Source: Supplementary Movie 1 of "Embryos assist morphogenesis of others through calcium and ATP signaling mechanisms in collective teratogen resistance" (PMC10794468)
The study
The authors raise Xenopus laevis embryos in groups of different sizes, challenge them with agents that disturb development, and ask whether embryos influence one another. In a separate assay they injure an embryo mechanically and image calcium.

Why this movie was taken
It belongs to the injury assay and shows the injured embryo. Embryos (stage 10-12) carry the calcium reporter GCaMP6s from injected mRNA (grey, brighter when calcium is higher). They sit in a channel of an acrylic holder in 0.1x MMR medium under a thin layer of oil, and one is wounded locally with a pulled glass needle. The supplement says the bright spot on the injured embryo is the site of injury. One embryo is visible in this file; the supplement's description mentions top, middle and bottom views, so its match to this single view is not certain. Images were acquired every 2 s for 20 min after injury; the printed clock runs from 00:00 to 19:24, read as min:s. Scale bar 500 µm.

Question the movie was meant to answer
How does the calcium signal in the embryo behave, in space and time, after a local mechanical injury?

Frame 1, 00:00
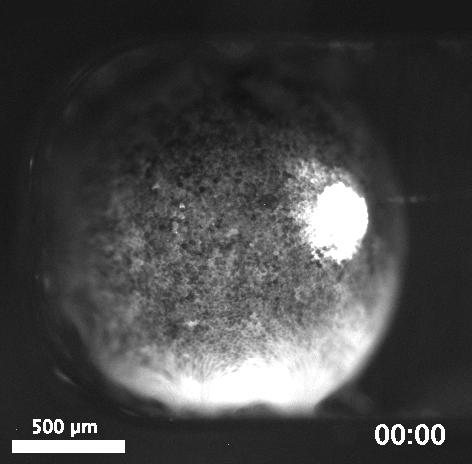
The Xenopus gastrula is a ball of cells wrapped in an outer epithelium, whose small, tightly joined cells appear here as a fine mosaic. Resting cells keep cytosolic calcium near 100 nM by pumping it out of the cell and into the ER, far below the roughly 0.2 mM expected in 0.1x MMR. A needle breach lets calcium flood into torn cells. In other wounded epithelia, including Xenopus, intact neighbours then raise their own calcium through channels, ER release and signals such as ATP or IP3, and this helps drive actomyosin contraction that closes the wound. The experiment asks how far this response travels and how long it lasts.

At clock zero the response is already under way, so there is no pre-injury baseline. GCaMP6s saturates in a patch roughly 250 by 350 µm, many cells across. Its ragged, cell-scale edge suggests that whole cells have switched to high calcium, probably including unbroken neighbours. A weaker, patchy fringe on the side facing the embryo's centre indicates partial recruitment there, while most of the epithelium stays dim. The broad glow along one embryo margin lies away from the wound and may reflect pale yolky tissue, uneven reporter or scattered light; one frame cannot separate these from raised calcium.

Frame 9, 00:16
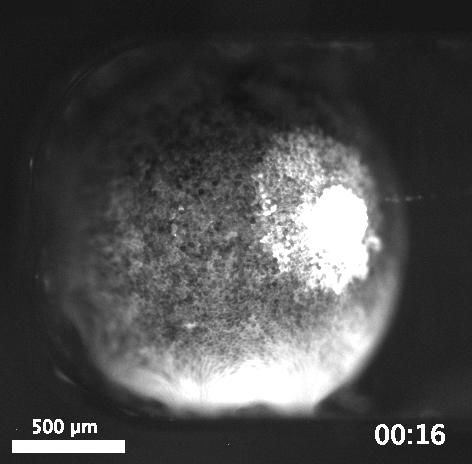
The calcium response is spreading from cell to cell through the intact epithelium. The responding zone advances about 155 to 190 µm inward in 16 s, averaging 10 to 12 µm/s. It moves at about 14 µm/s over the first 10 s and at 4 to 8 µm/s after that. That slowing fits a messenger diluting as it spreads, such as ATP outside cells or IP3 through gap junctions, better than a wave renewed at full strength by each cell, but the movie cannot identify the carrier.

Cells respond unequally. A few at the inner front flare well above their neighbours within 6 s and stay bright, perhaps because their stores, receptors or reporter levels differ. GCaMP6s saturation extends mainly toward the glowing margin, while the opposite side brightens only moderately. A small bright projection grows beside the wound's outer edge, possibly newly recruited cells or extruded material. The distant epithelium stays near its starting level, and the marginal glow is steady, which weakens the idea that it is wound-driven.

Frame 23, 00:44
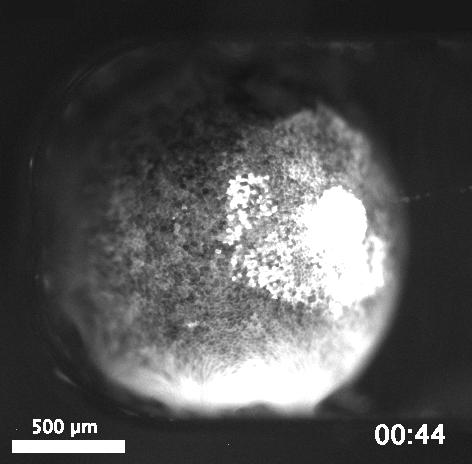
The intact epithelium is still recruiting cells, but more slowly: the inner front advances roughly 150 to 180 µm in 28 s, about 5 to 6.5 µm/s. The few early flaring cells become a cluster of dozens, growing mainly away from the wound, while dim cells persist among them. Cells at this front saturate GCaMP6s more strongly than many cells nearer the wound, so my earlier picture of simple messenger dilution now looks incomplete. Probably a spreading messenger triggers amplification, such as IP3-driven ER release, in the more sensitive cells; uneven reporter loading could exaggerate the contrast.

The sheet also starts to move. By about 30 s, cells 300 to 500 µm from the wound are sliding toward it, about 20 s after their calcium rose, which fits calcium-triggered actomyosin contraction.

Behind the lower front, some previously saturated cells dim enough to show a honeycomb, suggesting calcium clearance has begun, while the wound patch stays saturated. Away from the glowing margin, the response spreads about 100 µm but remains moderate. The projection lengthens into a band along the embryo surface, favouring recruited cells over extruded material. Distant epithelium remains near its starting level.

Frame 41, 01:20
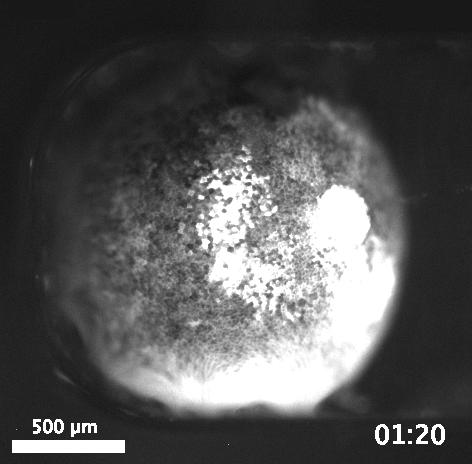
The epithelium now carries the calcium rise outward as a moving zone, with recovery behind it. The inner front advances another 100 to 130 µm in 36 s, about 3 to 4 µm/s, yet its cells still saturate GCaMP6s. That combination fits a spreading messenger that slows while sensitive cells amplify it locally. Scattered cells light up ahead of the packed front, so recruitment remains uneven.

The sheet is pulled toward the wound at the same time. Cells about 600 µm away slide 15 to 20 µm inward while those at 350 µm move only a few micrometres, so the tissue between them is shortening. Cells ahead of the front move before their own calcium rises, so they are probably dragged by contracting cells nearer the wound. In other Xenopus gastrulae, extracellular ATP makes this epithelium contract through actomyosin (PMC12516192).

Between the front and the wound, many cells have dimmed into a clear honeycomb, probably because pumps are returning calcium to the ER and outside medium. The wound core stays saturated, perhaps because damaged membranes keep leaking. The fastest spread, roughly 200 µm, follows the embryo's outer edge until the band merges with the marginal glow. The far epithelium remains near its starting level.

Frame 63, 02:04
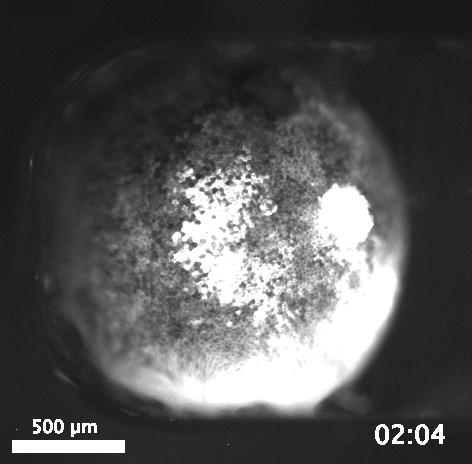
The epithelium's calcium wave is running out of reach. Its inner front gains about 100 to 115 µm in 44 s, roughly 2.5 µm/s, but nearly all of that comes before about 01:50, after which the edge barely moves. Probably the messenger has fallen below the level needed to trigger release in the next cells. The pull toward the wound now reaches farther out: cells about 750 µm away slide another 15 to 20 µm inward while those within 350 µm have almost stopped, so the shortening zone has spread outward with the calcium wave.

The cluster's wound-facing edge stays put and its early flaring cells still saturate GCaMP6s, so this zone is widening; my description of a moving zone with recovery behind it was too simple. These cells hold calcium high for longer than many nearer the wound, suggesting sustained release or entry, or slower clearance, though heavy reporter loading would also delay visible dimming. Persistent dim cells among them may be refractory or poorly loaded.

Recovery continues below the wound, where part of the saturated band fades to honeycomb, confirming a reversible calcium rise there. The wound core remains saturated with no clear closure, and distant epithelium remains unrecruited.

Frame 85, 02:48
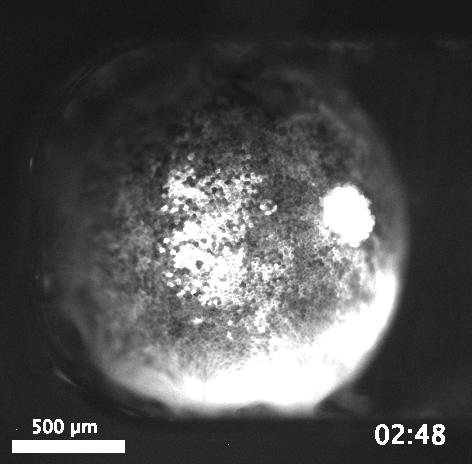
The epithelium is still recruiting a few cells at its inner front while calcium recovers across most of the area behind. The front gains about 40 to 60 µm, mostly by 02:26, then nearly stalls; so the pause I read as the wave running out of reach was only temporary. Recruitment now comes in patches, as expected if a weak messenger near threshold triggers only the more sensitive cells. One dim cell becomes enclosed by newly bright neighbours, so the signal can bypass a non-responder, through other contacts or outside cells.

The pull toward the wound has nearly stopped. Cells 750 µm away have moved about 45 µm inward since the start and those at 350 µm only about 15 µm, so the sheet between them is roughly 8% shorter in projection, as a contraction passing with the wave would leave it.

Within the cluster, solid GCaMP6s saturation breaks into a honeycomb, especially on its wound-facing side. Clearance is therefore overtaking release even there. The band below the wound also fades, and the adjoining marginal glow retreats slightly, so part of that glow was probably wound-driven after all. The wound core stays saturated, but its rim sharpens as neighbouring cells recover; this is not evidence of closure.

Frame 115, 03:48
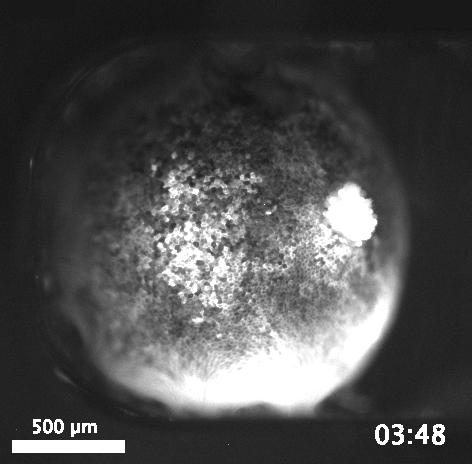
The epithelium beside the wound is mounting a second calcium rise while the first fades farther out. From about 03:20, recovered cells along the wound's lower inner rim brighten again. The response spreads outward cell by cell and around the rim, reaching roughly 150 to 180 µm by 03:48 (about 5 to 6 µm/s), though it remains patchy and mostly below GCaMP6s saturation. My picture of one wave followed by recovery was therefore incomplete. Tissue beside the wound, at rest since about 02:00, starts sliding inward again by a few micrometres, so the new rise is probably driving a second contraction.

These cells were not exhausted: pumps had probably refilled their ER, and their release channels had regained sensitivity. In other Xenopus gastrulae the wound calcium wave has a latent period: a wound about 2 min after the first evokes little calcium, and one several minutes later a full response (PMC10918254). The origin at the rim suggests renewed signalling from the still-saturated wound core, perhaps ATP from failing cells or tension on neighbours, but nothing here identifies the trigger.

In the distant cluster, saturation breaks further into individually resolved cells, so clearance continues, although a few cells at its far edge are newly recruited. The core shifts and changes outline slightly, without clear closure.

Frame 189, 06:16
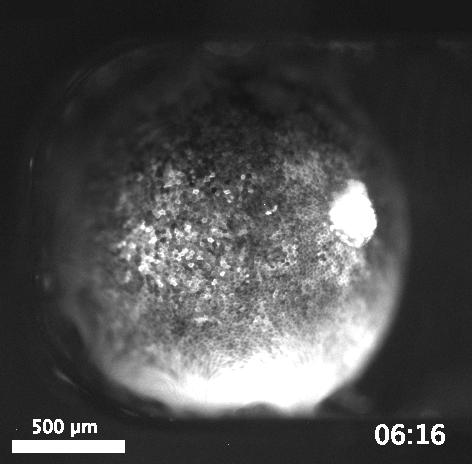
The epithelium around the wound is now signalling in repeated pulses that sweep around it. The second rise reaches cells above the wound by about 04:04, expands as an arc to some 450 µm from the wound centre by 04:40, and clears from the rim while more distant cells are still bright. From about 05:00 the lower inner rim lights again; this third, weaker rise moves down the flank by 05:40. From about 05:48 cells above the wound light in turn and spread along the upper and outer rim by 06:16, as the lower inner rim fades. Starts about 1.6 min apart suggest cycles of ER release, pumping and refilling, probably paced by continuing signals from the saturated core.

The distant cluster is mostly clearing to scattered bright cells, yet its far side recruits new cells about 100 µm farther out, below 1 µm/s, so the first response was still creeping outward. The marginal glow retreats strongly beside the wound, confirming a wound-driven component there.

The core narrows by about 25 µm but lengthens slightly. Tissue about 300 to 350 µm from its centre slides another 6 to 11 µm inward, fastest as the second pulse passes, so actomyosin contraction is probably pulling it. This is not yet closure.

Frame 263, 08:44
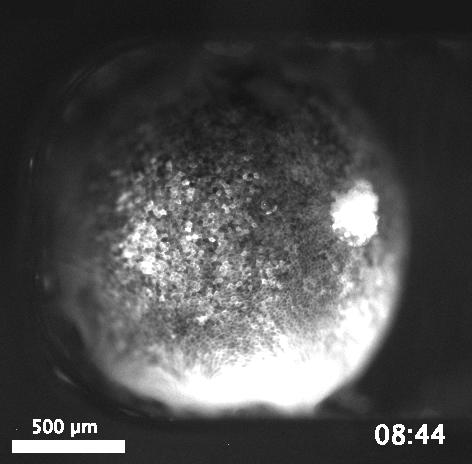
The epithelium fires a fourth pulse that travels all the way to the distant cluster. From about 06:28 the upper inner rim relights, about 1.5 min after the third start. By 07:00 the response is a complete ring around the wound, and it expands while cells inside it clear from about 07:10. The inner front passes 600 µm near 08:10 and 700 µm near 08:40, about 4 to 5 µm/s, so the cluster's renewed brightness is mostly this wave arriving rather than cells cycling on their own. A complete ring, relayed undiminished into sensitive cells, fits excitable release better than dilution from the core. Near 08:40 a few cells above the wound brighten again, the first sign of another pulse, about 2.2 min after the fourth began.

Below the wound, patches intensify from 07:06 and merge with the marginal glow by 08:44, showing that this flank can respond repeatedly. Tissue beside the wound slides another 5 to 7 µm inward as the pulse passes, then stops.

The core becomes more knobbly and its saturated part shortens by about 50 µm as an upper lobe dims and loosens, probably rounded damaged cells; closure is not apparent.

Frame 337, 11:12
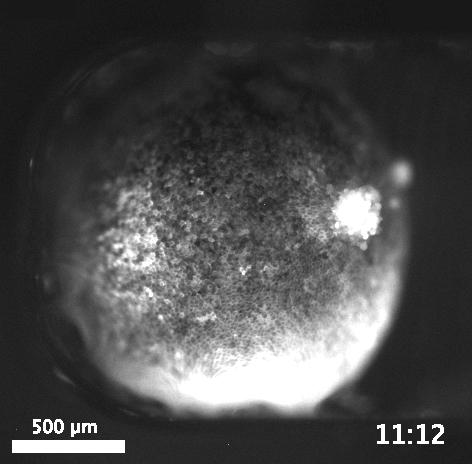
The epithelium beside the wound is still pulsing, but more slowly. A fifth rise begins above the wound near 08:40 and a second focus lights below it near 09:00; they spread up and down the flank by 09:34 and clear by 10:22. A sixth begins at the upper inner rim near 10:46 and covers the inner rim by 11:12. Starts are now about 2.1 to 2.2 min apart instead of about 1.5. Slower ER refilling or a weaker trigger could explain this. The two foci suggest that any excitable part of the rim can start a pulse. With each rise the neighbouring tissue slides only another 2 to 3 µm inward.

Farther away, calcium falls across most of the cluster's wound-facing part while its far edge advances roughly 50 µm, under 0.5 µm/s. Small groups of cells also flash on their own, suggesting local release without a passing wave.

The wound sheds material: a rounded, GCaMP6s-bright body, probably a clump of damaged cells, buds off by 09:34 and drifts outward, and a smaller one follows by 10:48. The core shortens by about 15 to 35 µm, at least partly through this loss, so its shrinkage is not proof of closure.

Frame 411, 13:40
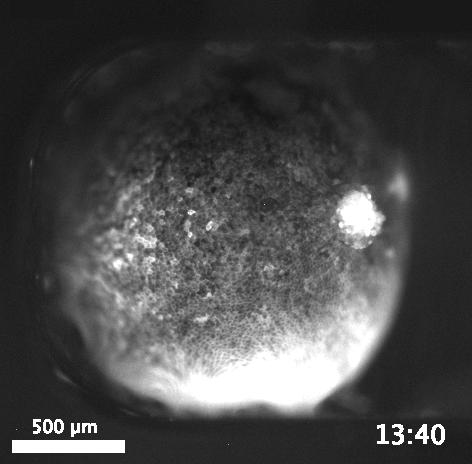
The epithelium's wound-centred pulses are weakening but keep their pace, and calcium activity elsewhere is becoming a matter of scattered single cells. The sixth rise reaches roughly 200 µm inward by 11:36 without saturating GCaMP6s, then clears from the rim by 12:02. From about 13:05, some 2.3 min after the sixth began, cells along the lower rim brighten again, and by 13:36 a few neighbours below and inward of it have followed. This faint seventh rise recruits only scattered cells, so the drive from the core is probably waning or its neighbours desensitising, rather than the rhythm itself failing.

In the distant cluster, solid brightness breaks into individual cells and its spread halts. Different single cells or pairs flash between cluster and wound, consistent with local ER release near threshold. The flank below the wound also dims into patches, so pumps are outpacing release there too.

The saturated core shrinks by about 30 µm. The dimmer cells that appear along its lower edge light with the seventh rise, so they are probably cells of the wound margin signalling rather than newly loosened ones. Another clump detaches by 12:50 and drifts outward, so damaged cells are probably still being shed; closure is not apparent.

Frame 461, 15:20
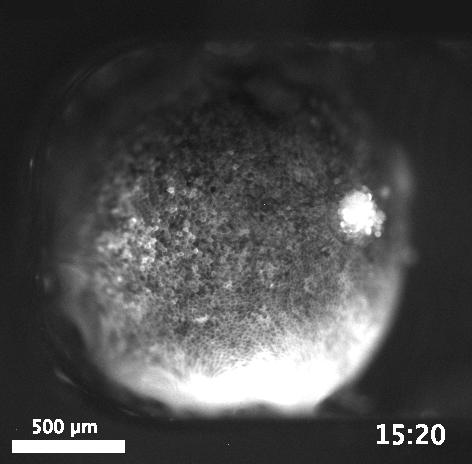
The epithelium sends a faint seventh rise around the wound, then settles. The rise that began at the lower rim moves to the inner rim by about 13:48 and the upper inner rim by 14:00. It reaches scattered cells above the wound, up to some 150 µm beyond the rim, by 14:36, while the lower rim darkens behind it; by 15:00 it has mostly gone. It recruits far fewer cells than earlier rises, so rim cells can still pass the signal sideways but barely outward.

In the distant cluster, calcium keeps falling and few cells still approach GCaMP6s saturation. Nearer the wound, a pair of active cells becomes a compact group of about four by 13:56, shrinks to one by 14:30 and is dark by 15:04. Such a short reach suggests ER release that can still recruit immediate neighbours but no longer propagates. One small patch above the marginal glow stays bright throughout, so it may be heavily loaded with reporter or damaged.

The core resolves into distinct rounded cells and a small body separates on its outer side. Its lower fringe dims in place, as expected if those margin cells are pumping calcium back out. A rounded wound margin now shows around the clump, so the core's apparent shrinkage is not closure.

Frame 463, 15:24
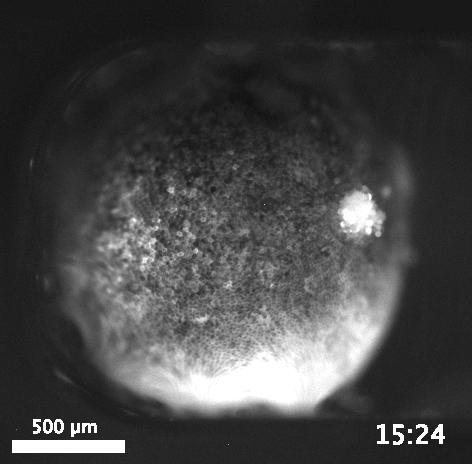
The epithelium shows no new calcium event in these 4 s: no cell is newly recruited, no wave leaves the wound rim, and the same individual cells stand out in the distant cluster and between it and the wound. GCaMP6s signal does fall across the core, flank, marginal glow and cluster together, without a travelling front. Tissues that have been clearing calcium at very different rates would hardly recover in step, so this is probably a drop in excitation light or detection rather than synchronized pumping, and the flank's dimming should not be counted as recovery.

The drop relieves some saturation, so the wound core now resolves more clearly as a clump of packed, rounded cells, supporting the earlier view of loosened, damaged cells. Its size and outline are essentially unchanged, so there is no further shedding or closure here.

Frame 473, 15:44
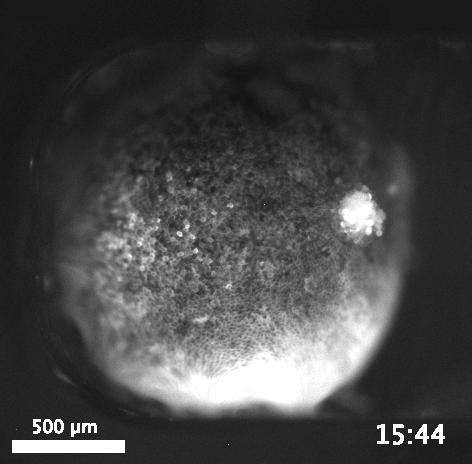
The epithelium is now signalling through isolated cells, with no travelling wave. On the wound-facing side of the distant cluster, one already faintly active cell brightens sharply by 15:34 and stays bright. A second lights about two cell widths away by 15:44, as does a third roughly 250 µm off toward the wound, with no active cells linking them. That pattern fits independent ER release in cells near threshold, though a weak shared messenger could still raise the odds of firing.

Meanwhile several cells along the cluster's wound-facing edge dim while others brighten, so this is real local clearance. The uniform drop noted at 15:24 has not reversed, which leaves slow overall trends uncertain.

The wound rim stays quiet, more than two and a half minutes after the faint seventh rise began there, so the earlier pacing has lapsed. The core keeps its size and saturation, while the small body on its outer side drifts about 25 to 30 µm farther out, consistent with shed cells or debris rather than closure.

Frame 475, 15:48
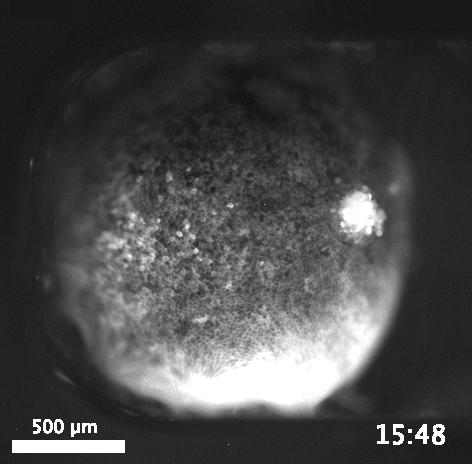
The epithelium shows no clear new calcium event in these 4 s. The same isolated cells stay active between the distant cluster and the wound, which means their calcium rises last longer than a few seconds. No wave leaves the wound rim.

GCaMP6s signal does rise along the marginal glow and the flank below the wound, where the saturated area widens. The neighbouring honeycomb brightens too, with no travelling front and no newly recruited cells. A calcium wave should cross this tissue at only a few micrometres per second, so a step this broad is more probably excitation or detection recovering from the drop noted at 15:24 than a flank response. A real rise in the glow cannot be ruled out, because saturation hides its cells.

The wound core keeps its outline and its rounded cells, and the shed body beside it stays put, so neither further shedding nor closure is evident.

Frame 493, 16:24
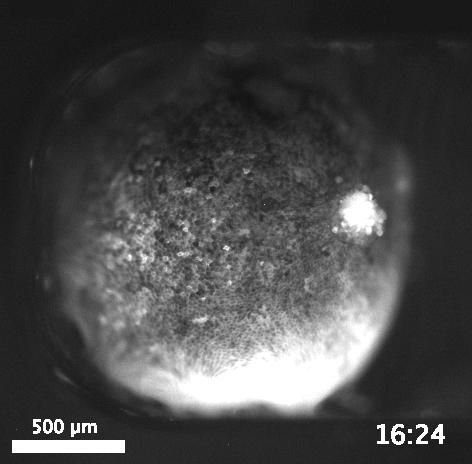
The epithelium keeps signalling through short-lived calcium rises in scattered cells, with no wave leaving the wound rim more than three minutes after the faint seventh rise began. Between the cluster and the wound, one bright cell dims by 15:54 as another lights about 200 µm away and holds for at least 30 s. A third stays bright until about 16:06 and fades by 16:18. New cells or pairs light from 16:06, including one about 350 µm from the sustained cell by 16:18. This turnover, without a front linking the sites, fits independent ER release ended by pumping, with duration set by each cell; a weak diffuse messenger could still keep them near threshold.

The distant cluster's far side dims while individual cells on its wound-facing side brighten, so clearance there is uneven.

A small bright rounded cell appears in place at the lower inner rim of the wound by 16:06, probably a margin cell with newly high calcium, though loosening from the clump is possible. The shed body drifts about 40 µm outward. Closure is not evident.

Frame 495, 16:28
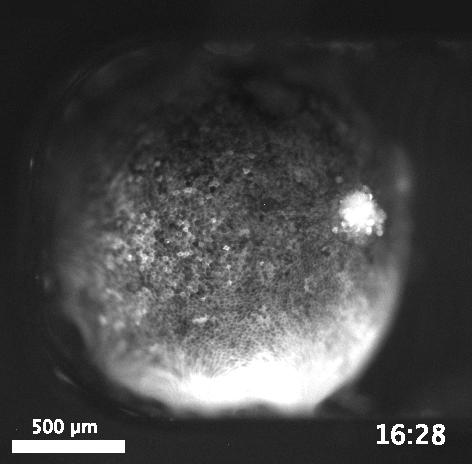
The epithelium shows no clear new calcium event in these 4 s. The same scattered cells between the distant cluster and the wound stay active, including the sustained bright one, so their rises again outlast a few seconds. No wave leaves the wound rim.

GCaMP6s signal falls over the marginal glow and the flank below the wound, where the saturated area shrinks, and the neighbouring honeycomb and wound core dim slightly too. No front crosses the tissue. Because this resembles the drop at 15:24, which reversed by 15:48, it is more probably another fluctuation in excitation or detection than calcium clearance; the repeat strengthens that reading. Local clearance within the glow cannot be excluded, since saturation hides its cells.

The core keeps its outline, and the small rounded cell at its lower inner rim stays attached, so neither further shedding nor closure is evident.

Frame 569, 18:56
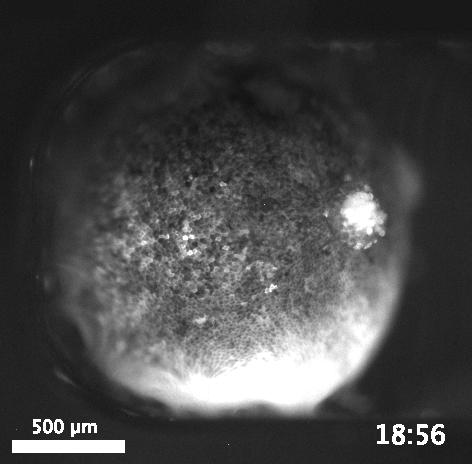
The epithelium sends no wave outward from the wound, but cells of the wound margin are firing again. A cell at the inner rim flashes near 16:42, others along the inner and lower rim follow by 17:10, and two small groups on the lower rim, one spindle-shaped, are bright near 17:30 and fade by 18:16. A crescent along the lower rim lights from about 18:30. Each site involves one to a few cells and nothing spreads into the sheet, so margin cells probably still receive a trigger from the core that no longer propagates.

Scattered activity elsewhere is gathering into small groups of touching cells. Two to four neighbours between cluster and wound light by 17:18, stay bright at 17:42 and fade by 18:06. By 18:32 a chain roughly 150 µm long rises on the cluster's wound-facing side and persists, and by 18:56 another few cells saturate nearer the wound. My emphasis on independent single-cell release was therefore too strong: release can probably still recruit adjoining cells, perhaps through gap junctions or local ATP. The cluster's far side loses most of its bright individuals, suggesting continued clearance.

The blurred shed body drifts some 50 µm outward. The rounded margin persists around the core; closure is not evident.

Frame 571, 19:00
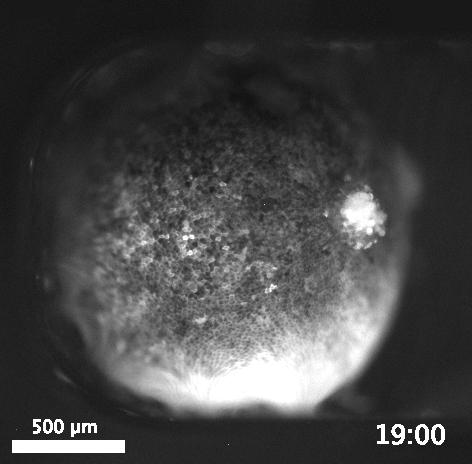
The epithelium shows no clear new calcium event in these 4 s. The chain on the cluster's wound-facing side and the small group nearer the wound are the same cells as before. Their calcium therefore stays raised for at least several seconds, as expected if pumping takes longer than this to outpace release or entry. No neighbours join either group, and no wave leaves the wound rim, so local recruitment still fails to propagate.

GCaMP6s signal falls together over the marginal glow, flank, cluster and wound core, mostly after 18:58 and without a travelling front. As at 15:24 and 16:28, this is more probably a drop in excitation or detection than synchronized calcium clearance, although a small real decline within the saturated glow could be hidden.

With less saturation, the core again resolves into packed, rounded cells. Its outline and lower fringe are unchanged, so neither further shedding nor closure is evident.

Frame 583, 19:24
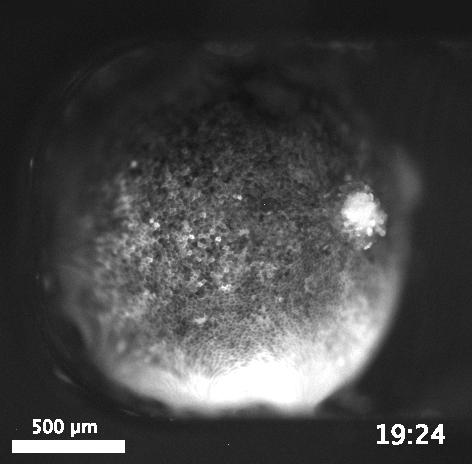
The epithelium ends the recording still signalling locally, with calcium rises turning over cell by cell. The small group nearer the wound clears by about 19:12, while another group lights roughly 200 µm away on the side away from the wound. No active cells link them, so this is probably separate ER release rather than a travelling wave. The chain in the cluster shrinks from 19:08, and one of its paired bright cells fades by 19:24. Meanwhile a nearby single cell brightens by 19:12, a pair rises farther out, and an isolated cell lights near the cluster's upper edge from 19:16. Release therefore remains possible far from the wound, but cannot spread.

No wave leaves the wound, more than six minutes after the faint seventh rise began. The crescent of cells along the lower rim dims in place to one or two bright cells, so calcium is probably clearing in margin cells that fired recently. The core itself stays bright inside a still visible margin, so wound closure is not shown by the end.

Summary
The gastrula's epithelium converts a local wound into a long-range calcium signal and a pull toward the wound. Torn cells probably leak calcium and release messengers; intact neighbours respond, then pump calcium back out. At 00:00 a patch of about 250 by 350 µm already saturates GCaMP6s. The response spreads inward at 10 to 12 µm/s, slows to about 2.5 µm/s by 02:04, and by 02:48 occupies a cluster reaching roughly 0.8 mm from the wound, while nearer cells recover. Its far edge later creeps to about 1.05 mm (projected distances). From about 30 s the sheet slides toward the wound from several sides, by up to 45 µm, probably by actomyosin contraction.

From 03:20 the wound rim launches six further rises, starting about 1.5 min apart at first and 2.1 to 2.3 min apart later. The fourth, from 06:28, becomes a complete ring and reaches the cluster; the seventh, from 13:05, only flickers around the rim. Afterwards activity dwindles to single cells and small groups, including margin cells, that persist at 19:24. The core sheds bright rounded bodies and shrinks inside a margin that stays visible, without proven closure. The flank's added brightness has largely receded by the end, so part of it was probably wound-driven.

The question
The movie answers the question partly. It shows clearly that calcium rises at the wound, spreads across many cells, recovers nearest the wound first, recurs in pulses and ends as scattered local activity. Frames 00:00 and 02:48 show the spread and the recovery behind it; 03:20 to 14:50 contain the repeated rises; 15:48 and 19:24 show the scattered phase.

It lacks a pre-injury baseline and shows no uninjured control in view, so late flashes may not all be wound-induced. Saturation hides amplitudes, and one embryo cannot show typical behaviour. Brief brightness steps (such as 15:24, 15:48, 16:28) blur slow trends; Movie 2 shows the same embryo beside an uninjured one that steps at the same times, so they are not calcium. The messenger cannot be determined here, although in Movie 4 added ATP alone evokes calcium in an unwounded embryo. Effects on neighbours need Movie 2.

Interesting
The rim fires repeatedly, slowing and weakening before it fails. In other Xenopus gastrulae the wound calcium wave behaves as an excitable wave with a latent period (PMC10918254), which could set this pace together with ER refilling and a waning core signal. I am confident of the pulses, less of their mechanism. Blocking SERCA or IP3 receptors, or degrading ATP with apyrase, would separate these ideas.

The sheet moves toward the wound in steps as calcium passes, and distant cells are dragged before their own calcium rises. Contraction driven by extracellular ATP is known in this epithelium (PMC12516192). The convergence is clear, though some embryo rolling may add to it; its cause is not shown. Myosin inhibition and an F-actin marker would test it.

Cells several hundred micrometres away saturate more strongly and longer than many nearer cells, with dim cells among them. Cells that were dim at the start tend to stay dim, so reporter loading explains part of the mosaic. ATP in Movie 4 also evokes a sharply bounded bright patch without a wound, so regional sensitivity or loading is likelier than distance. A co-injected reference fluorophore would separate these.

